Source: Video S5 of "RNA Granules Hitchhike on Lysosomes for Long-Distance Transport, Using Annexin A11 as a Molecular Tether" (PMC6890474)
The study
The authors use live imaging, proximity-labelling proteomics and in vitro assays to ask how RNA granules, which have no membrane, are moved over long distances in cells, and what the ALS-associated protein annexin A11 (ANXA11) does in this.

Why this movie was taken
It examines an ALS-associated mutation, R235Q, in the C-terminal annexin region of ANXA11. A cultured rat cortical neuron axon is filmed live. Four horizontal strips show the same stretch of axon, top to bottom: ANXA11(R235Q) (green), LAMP1 (magenta), G3BP1 (red) and the merge. LAMP1 marks vesicles the authors call lysosomes, though some may be non-degradative; G3BP1 is an RNA granule protein. For similar imaging the paper used mEmerald, HaloTag and mCherry tags respectively. The printed clock runs from 00:00:00 to 00:04:00, probably h:min:s (4 min, about 5 s per frame), but its units are not stated. No scale bar is visible.

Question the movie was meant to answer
In an axon expressing R235Q ANXA11, how do the mutant protein, LAMP1 vesicles and G3BP1 signal behave over time, and how do they relate to one another?

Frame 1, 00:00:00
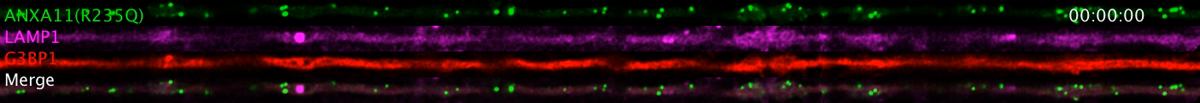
This axon supplies distant cytoplasm with RNA by long-range transport: kinesin and dynein haul membrane organelles along its microtubules, but RNA granules have no membrane for a conventional cargo adaptor to grip. ANXA11 is a plausible tether, because other work shows that its disordered N-terminal region can condense with granule components while its C-terminal annexin repeats bind acidic phospholipids in a calcium-sensitive way. R235Q lies in the annexin region, so the experiment asks whether the mutant can still link G3BP1 granules to moving LAMP1 vesicles.

At the start, mutant ANXA11 is concentrated in many small, compact puncta scattered along the axon, singly or in clusters, over a faint background. These could be condensates or, since R235Q is reported to be aggregation-prone, more solid assemblies; one frame cannot distinguish them. LAMP1 marks one large, round vesicle and a few smaller spots amid diffuse or unresolved signal, and the large vesicle carries no obvious ANXA11 punctum. G3BP1 fills the shaft almost continuously, without matching enrichment at most mutant puncta, so much of it is probably dispersed in the cytoplasm, though that strong pool could hide small granules. The mutant thus appears largely separate from both partners; whether anything is being transported must come from later frames.

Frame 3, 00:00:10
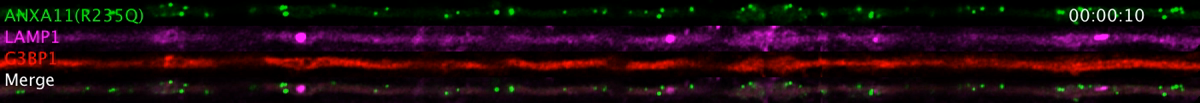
The axon's transport machinery is working, but it is moving LAMP1 vesicles without the mutant ANXA11. One elongated LAMP1 vesicle runs along the shaft in the same direction across both 5 s steps, probably the spot that was faint at the start. Such a directed run suggests a microtubule motor, though without knowing where the soma lies, kinesin and dynein cannot be told apart. The vesicle passes through a group of R235Q puncta and none leaves with it, so proximity alone does not produce stable coupling here. No distinct G3BP1 granule clearly follows it either, although the strong shaft signal could hide a small one.

Farther along, a second LAMP1 spot appears beside an existing one, then a single brighter spot remains; the two may have met, but overlap and fusion look alike at this resolution. The large round vesicle stays put, as do nearly all mutant puncta, which fits assemblies that are anchored or simply not attached to motor-driven cargo.

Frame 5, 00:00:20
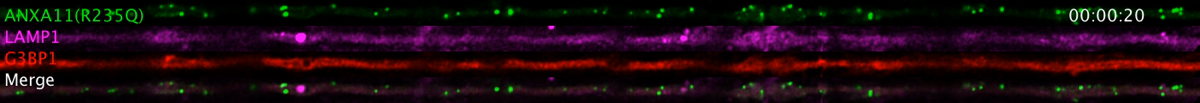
LAMP1 vesicles keep moving while the mutant ANXA11 stays behind, now in a second place. The elongated vesicle advances by 00:00:15 past more R235Q puncta and is gone by 00:00:20, most likely out of view, since another step of that size would carry it past the end of the imaged stretch. The puncta along its path remain.

Mid-axon, the bright LAMP1 spot left by the earlier encounter separates: a vesicle runs on by 00:00:15 while a dimmer spot is left near the meeting place. The earlier meeting was therefore probably overlap rather than fusion, with one vesicle passing a resident one. The runner then stops next to a small, faint LAMP1 spot that was already there, and the two sit as a close pair. The mutant puncta beside the starting position do not follow, so the mutant again shows no stable coupling to a displaced vesicle.

Other small LAMP1 spots appear in single frames, but 5 s sampling is too coarse to link them. The large vesicle stays put, and G3BP1 remains a continuous shaft signal with no discernible granule moving with LAMP1.

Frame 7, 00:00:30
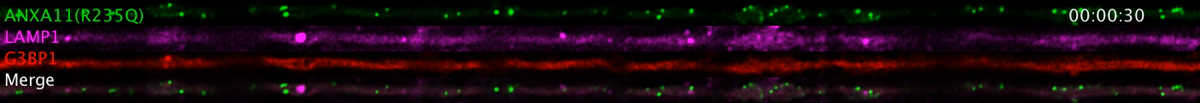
LAMP1 vesicles now move at different paces, and the mutant ANXA11 still does not visibly go with them. One small vesicle near mid-axon creeps the same way over both steps, much more slowly than the earlier runner, which could reflect intermittent motor engagement, drag or crowding. It carries no R235Q punctum, and none lies close to it. The neighbouring vesicle pair shifts only slightly and comes to rest beside an R235Q punctum that was already there, so closeness here comes from the vesicle's arrival, not from carriage of the mutant.

By 00:00:30 a bright LAMP1 spot has appeared beside a mutant cluster farther along. The cluster does not visibly rearrange, so this could be a vesicle passing or pausing; one frame cannot establish tethering. Other LAMP1 spots also come and go, but cannot be linked confidently.

The mutant puncta keep essentially the same arrangement, apart from small shuffles inside the broad, punctum-rich region. G3BP1 stays continuous, with a small gap at the flank of the large stationary vesicle. The gap does not match the vesicle's outline, so G3BP1 may be displaced there by the organelle or by something unlabelled next to it.

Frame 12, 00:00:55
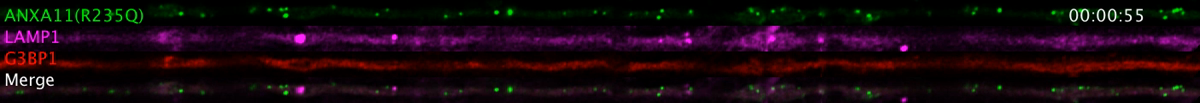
LAMP1 vesicles are travelling in both directions, and the mutant ANXA11 puncta still stay behind. The vesicle that appeared beside a mutant cluster at 00:00:30 sets off toward the mid-axon vesicle pair by 00:00:35, leaving the cluster in place, so they were not stably tethered. It slows from 00:00:40 to 00:00:50 beside another punctum at the edge of the broad, punctum-rich region, then leaves that spot, probably going deeper in; the punctum does not follow. The pause could be crowding, motor release or a weak, transient contact.

Meanwhile, a smaller vesicle probably runs the opposite way from 00:00:40, past a tight pair of R235Q puncta and the stationary large vesicle, without displacing either. At 00:00:55 a lone R235Q punctum appears near that pair with no LAMP1 vesicle beside it, so a few mutant bodies may move, or come into focus, on their own. Opposing runs fit kinesin and dynein both being active, so failed transport does not explain why the rest stay put.

Bright LAMP1 spots at the shaft's margins may lie in this axon or in a neighbouring process. G3BP1 remains continuous, with no granule discernibly accompanying either vesicle.

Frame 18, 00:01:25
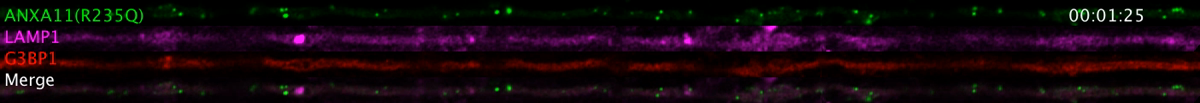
The axon keeps hauling LAMP1 vesicles past the mutant ANXA11 without visibly picking it up. In the broad, punctum-rich region, one vesicle moves toward the mid-axon pair, fast to 00:01:00 and more slowly to 00:01:05, then can no longer be followed. A brighter one travels the same way along the shaft's margin, slowing steadily, and by 00:01:10 it lies within the shaft beside an R235Q cluster. It is gone by 00:01:15, while the cluster stays. Because it runs along the shaft, it probably belongs to this axon or a parallel neighbour.

Slowing near mutant puncta has now recurred, so crowding or brief, weak contact remains possible, but nothing persists as stable co-transport. The mutant is not wholly immobile, however. The lone punctum near the tight pair lies against it by 00:01:00, and two puncta well beyond the punctum-rich region creep slowly toward it until about 00:01:20, while a neighbour stays still. Such slow shifts fit diffusion or slow drift of the cytoplasm better than motor-driven runs.

The mid-axon pair stays beside its R235Q punctum. G3BP1 stays mostly continuous; a brief streak at 00:01:10 has no LAMP1 vesicle beside it, and no granule discernibly follows either mover.

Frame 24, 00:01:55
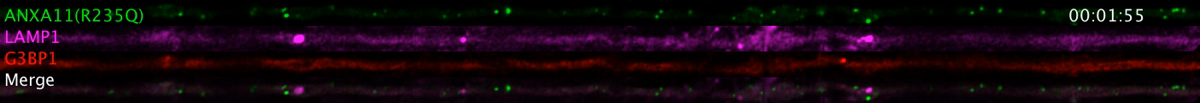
The axon still separates moving LAMP1 vesicles from the mutant ANXA11, and discrete G3BP1 bodies now stand out clearly. A vesicle near mid-axon hesitates until 00:01:35, then probably the same one runs toward the large stationary vesicle. It passes the brightest tight pair of R235Q puncta between 00:01:45 and 00:01:55, and both puncta stay put. A pause followed by a fast run suggests renewed motor engagement, without stable capture of the mutant.

A much brighter vesicle comes in from the end of the stretch beyond the punctum-rich region. A compact G3BP1 spot lies at that end at 00:01:40, and the vesicle itself appears at 00:01:45, probably shows as a dim body at 00:01:50, and by 00:01:55 reaches a small LAMP1 vesicle that has sat beside mutant puncta since 00:01:30. At 00:01:55 a compact G3BP1 spot lies a short way ahead along its path, with no matching R235Q punctum. This may be a granule, so G3BP1 is not wholly dispersed. If channels were imaged sequentially, a fast LAMP1–G3BP1 pair could look offset like this, but two isolated sightings cannot establish co-transport.

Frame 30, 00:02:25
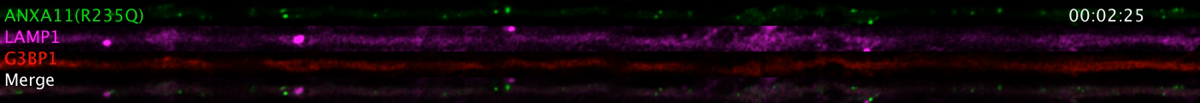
A G3BP1 body now probably travels with a LAMP1 vesicle, while the mutant ANXA11 still stays behind. The bright vesicle that had reached the cluster beyond the punctum-rich region leaves at once, crosses mid-axon, passes the large stationary vesicle and probably nears the far end by 00:02:25. Its speed varies, but it does not reverse. A compact G3BP1 spot lies ahead of it at 00:02:00, 00:02:05, 00:02:15 and, beside a very dim LAMP1 image, 00:02:20; none is discernible at 00:02:10 or 00:02:25. Its lead is roughly a third to a half of the vesicle's 5 s step, which sequential channel capture could produce. A granule moving separately just ahead would look similar.

The smaller runner from the previous interval travels the same way ahead of it, passing the large vesicle by 00:02:10, without a G3BP1 spot. The two come close near the far end, where only one bright body is seen at 00:02:25.

No R235Q punctum discernibly accompanies either, so endogenous ANXA11 or another tether may hold the granule. Bleed-through remains possible, though the equally bright stationary vesicle shows no such spot. Two LAMP1 spots near mid-axon shift from shaft to margin, pause, then vanish by 00:02:20, probably in a crossing process.

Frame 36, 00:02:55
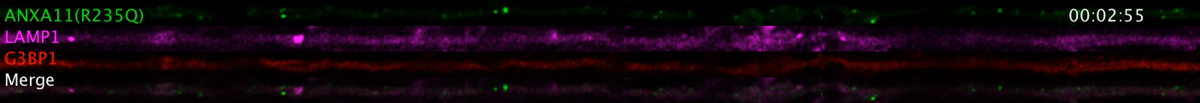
LAMP1 traffic continues in both directions without mutant ANXA11, but the fate of the G3BP1-associated vesicle is lost. A vesicle brakes near the far end and stays almost still from 00:02:35, with no compact G3BP1 spot discernible on it. It is only about half as bright as the body seen there at 00:02:25, so it is probably the smaller runner that arrived ahead, while the bright vesicle has most likely run on out of view. Its lack of G3BP1 therefore says little about whether the bright vesicle carried a granule.

Near mid-axon, another bright vesicle moves steadily away from the large stationary one from 00:02:40, angling from the margin into the shaft; its track may follow a branch or converging neurite. The nearby tight R235Q pair stays. A smaller vesicle rests until 00:02:35, then runs the same way into the punctum-rich region, also without discernible ANXA11.

At that region's far edge, a LAMP1 spot shifts back and forth beside an R235Q punctum until 00:02:50. The punctum does not follow these shifts, so prolonged proximity here is not rigid tethering.

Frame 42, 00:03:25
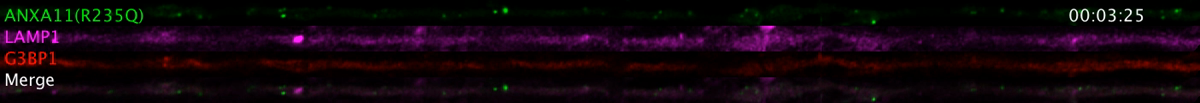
LAMP1 vesicles pass the R235Q puncta in another burst of traffic, and still none is discernibly carried off. A bright, two-lobed LAMP1 body appears at the shaft's margin by 00:03:05, between the tight R235Q pair near mid-axon and the punctum-rich region. It advances toward that region by 00:03:10 and is gone at 00:03:15. Its two lobes keep together, so they are probably two vesicles travelling in tandem, or one being stretched. A mutant punctum nearby stays put, as does a small LAMP1 spot at the opposite margin. No compact G3BP1 spot accompanies it, so bright LAMP1 cargo does not by itself produce an apparent granule.

Deeper in that region, one small vesicle edges up beside an R235Q punctum at 00:03:00, backs off slightly by 00:03:05 and fades, leaving the punctum behind. Another, at rest since 00:02:40, probably shifts toward mid-axon by 00:03:05; a brighter spot on its other side at 00:03:10 cannot be linked to it. The paused vesicle near the far end creeps onward until 00:03:10, without discernible G3BP1 enrichment.

From 00:03:15 obvious runs cease while most puncta hold position, so their immobility does not depend on passing traffic.

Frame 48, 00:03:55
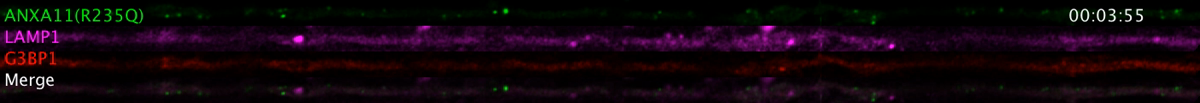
LAMP1 traffic resumes after the lull, while R235Q ANXA11 still stays out of it. A bright, round vesicle appears at the shaft's margin beyond mid-axon at 00:03:35 and speeds up toward the punctum-rich region until 00:03:45, then is lost. It may belong to a converging neurite. No R235Q punctum or compact G3BP1 spot follows it.

Farther along, a small vesicle probably runs toward mid-axon, stops by 00:03:45 near a mutant punctum at that region's far edge, then creeps back. The punctum stays put, so another close approach ends without visible co-transport.

A compact G3BP1 spot appears for one frame at 00:03:45 near the end of the stretch beyond that region, and at 00:03:55 a bright LAMP1 spot inside the region has a compact G3BP1 spot beside it, with no clear R235Q counterpart. A second G3BP1-bearing vesicle may have come in between these frames, which would resemble the earlier pair, but no continuous track shows it. Wherever motor-driven LAMP1 runs are traceable, the mutant puncta stay behind, consistent with defective coupling; without wild-type ANXA11 here, the movie alone cannot assign this to R235Q.

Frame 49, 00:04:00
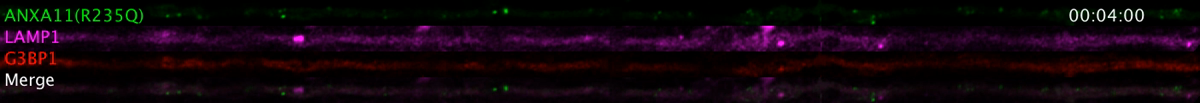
The axon ends the movie with a LAMP1 vesicle and a compact G3BP1 body brought together, without discernible mutant ANXA11. The bright vesicle inside the punctum-rich region, probably the one seen at 00:03:55, steps toward mid-axon. The G3BP1 spot, previously ahead of it, hardly shifts, so the two now line up. If channels were captured sequentially, a pair that moved and then stopped would close its offset this way, which moderately supports a granule riding on the vesicle. A vesicle simply reaching a stationary granule would look the same, and the G3BP1 spot is dimmer now. If they are coupled, endogenous ANXA11 or another tether could be responsible.

Another small vesicle at the region's far edge probably shifts toward mid-axon, back near a mutant punctum that stays put. To the end, most R235Q puncta sit close to where they began, beside working LAMP1 transport, while most G3BP1 remains a continuous pool and its co-transport is only suggested.

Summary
The axon moves RNA granules over long distances, probably by tethering them to motor-driven LAMP1 vesicles. In other work, ANXA11 acts as such a tether, its disordered N-terminus joining granules and its annexin repeats binding acidic membrane lipids when calcium is present [PMC11928461]. Here transport works: LAMP1 vesicles run, pause and restart, one leaving by 00:00:20, others moving in opposite directions around 00:00:40, and a bright one crossing most of the stretch from 00:01:45 to about 00:02:25. Bursts alternate with a lull from about 00:03:15 to 00:03:30.

R235Q ANXA11 sits in compact puncta, most of which hold position throughout. A few shuffle or creep locally, far more slowly than the vesicle runs. Vesicles pass or stop beside them, yet none visibly carries one away. G3BP1 is mostly a continuous, probably cytoplasmic pool. Compact G3BP1 spots appear near bright vesicles at 00:01:55–00:02:20 and 00:03:55–00:04:00, without discernible mutant. Over the movie the ANXA11 and G3BP1 signals fall to about a third of their starting level, probably from bleaching, so late absences are weaker evidence and fading puncta need not be dissolving.

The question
The movie answers partly. It is clear on the mutant and LAMP1: vesicles move past R235Q puncta without stable co-transport (00:00:00–00:00:20, 00:00:30–00:00:55, 00:01:45–00:02:25). Newly appearing LAMP1 spots coincide with mutant spots in about 20% of cases, no more than chance. Brief or weak contact is not excluded.

The puncta show no matching G3BP1 enrichment, although the strong shaft pool could hide small granules. Only about 6% of LAMP1 spots coincide with a G3BP1 spot, near chance, but one bright vesicle has a G3BP1 spot ahead of it in most frames from 00:01:55 to 00:02:20, so occasional co-transport is possible. Its later fate is not seen; the dimmer vesicle that rests near the far end from 00:02:35 is probably a different one.

In the study's companion movie with wild-type ANXA11, by the same count, about 82% of LAMP1 spots coincide with G3BP1 and 45% with ANXA11, well above chance (about 11% and 20%). The contrast supports defective coupling by R235Q, in line with reports that the mutant aggregates [PMC7226064] and impairs axonal granule transport [PMC13341712]. It compares one axon with another, and differences in expression, background or bleed-through could contribute.

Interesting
1. Some G3BP1 spots may travel with LAMP1 vesicles lacking visible mutant. Endogenous ANXA11 or another tether could hold them. Confidence is low to moderate: the spot leads the vesicle, which sequential imaging could explain, but fast pairs in the wild-type movie show almost no such lead. Simultaneous two-colour imaging, single-label controls and ANXA11 knockdown would test this.

2. Several vesicles slow or pause near mutant puncta, for example at 00:00:40–00:00:50 and 00:01:10, and a mid-axon vesicle rests beside one from about 00:00:30 to 00:01:45. The puncta might obstruct or weakly bind vesicles, or both might collect at crowded sites. Confidence is low. Pause positions could be compared with randomised punctum positions and with wild-type axons, using faster imaging and a microtubule marker.

3. The large LAMP1 vesicle stays put while others pass it, with a small G3BP1 gap at its flank throughout. It could be a docked or motor-poor organelle that displaces cytoplasm. I am confident that it is immobile, but not why. Its acidity, cathepsin activity, motors and ultrastructure could be examined with probes and correlative electron microscopy.

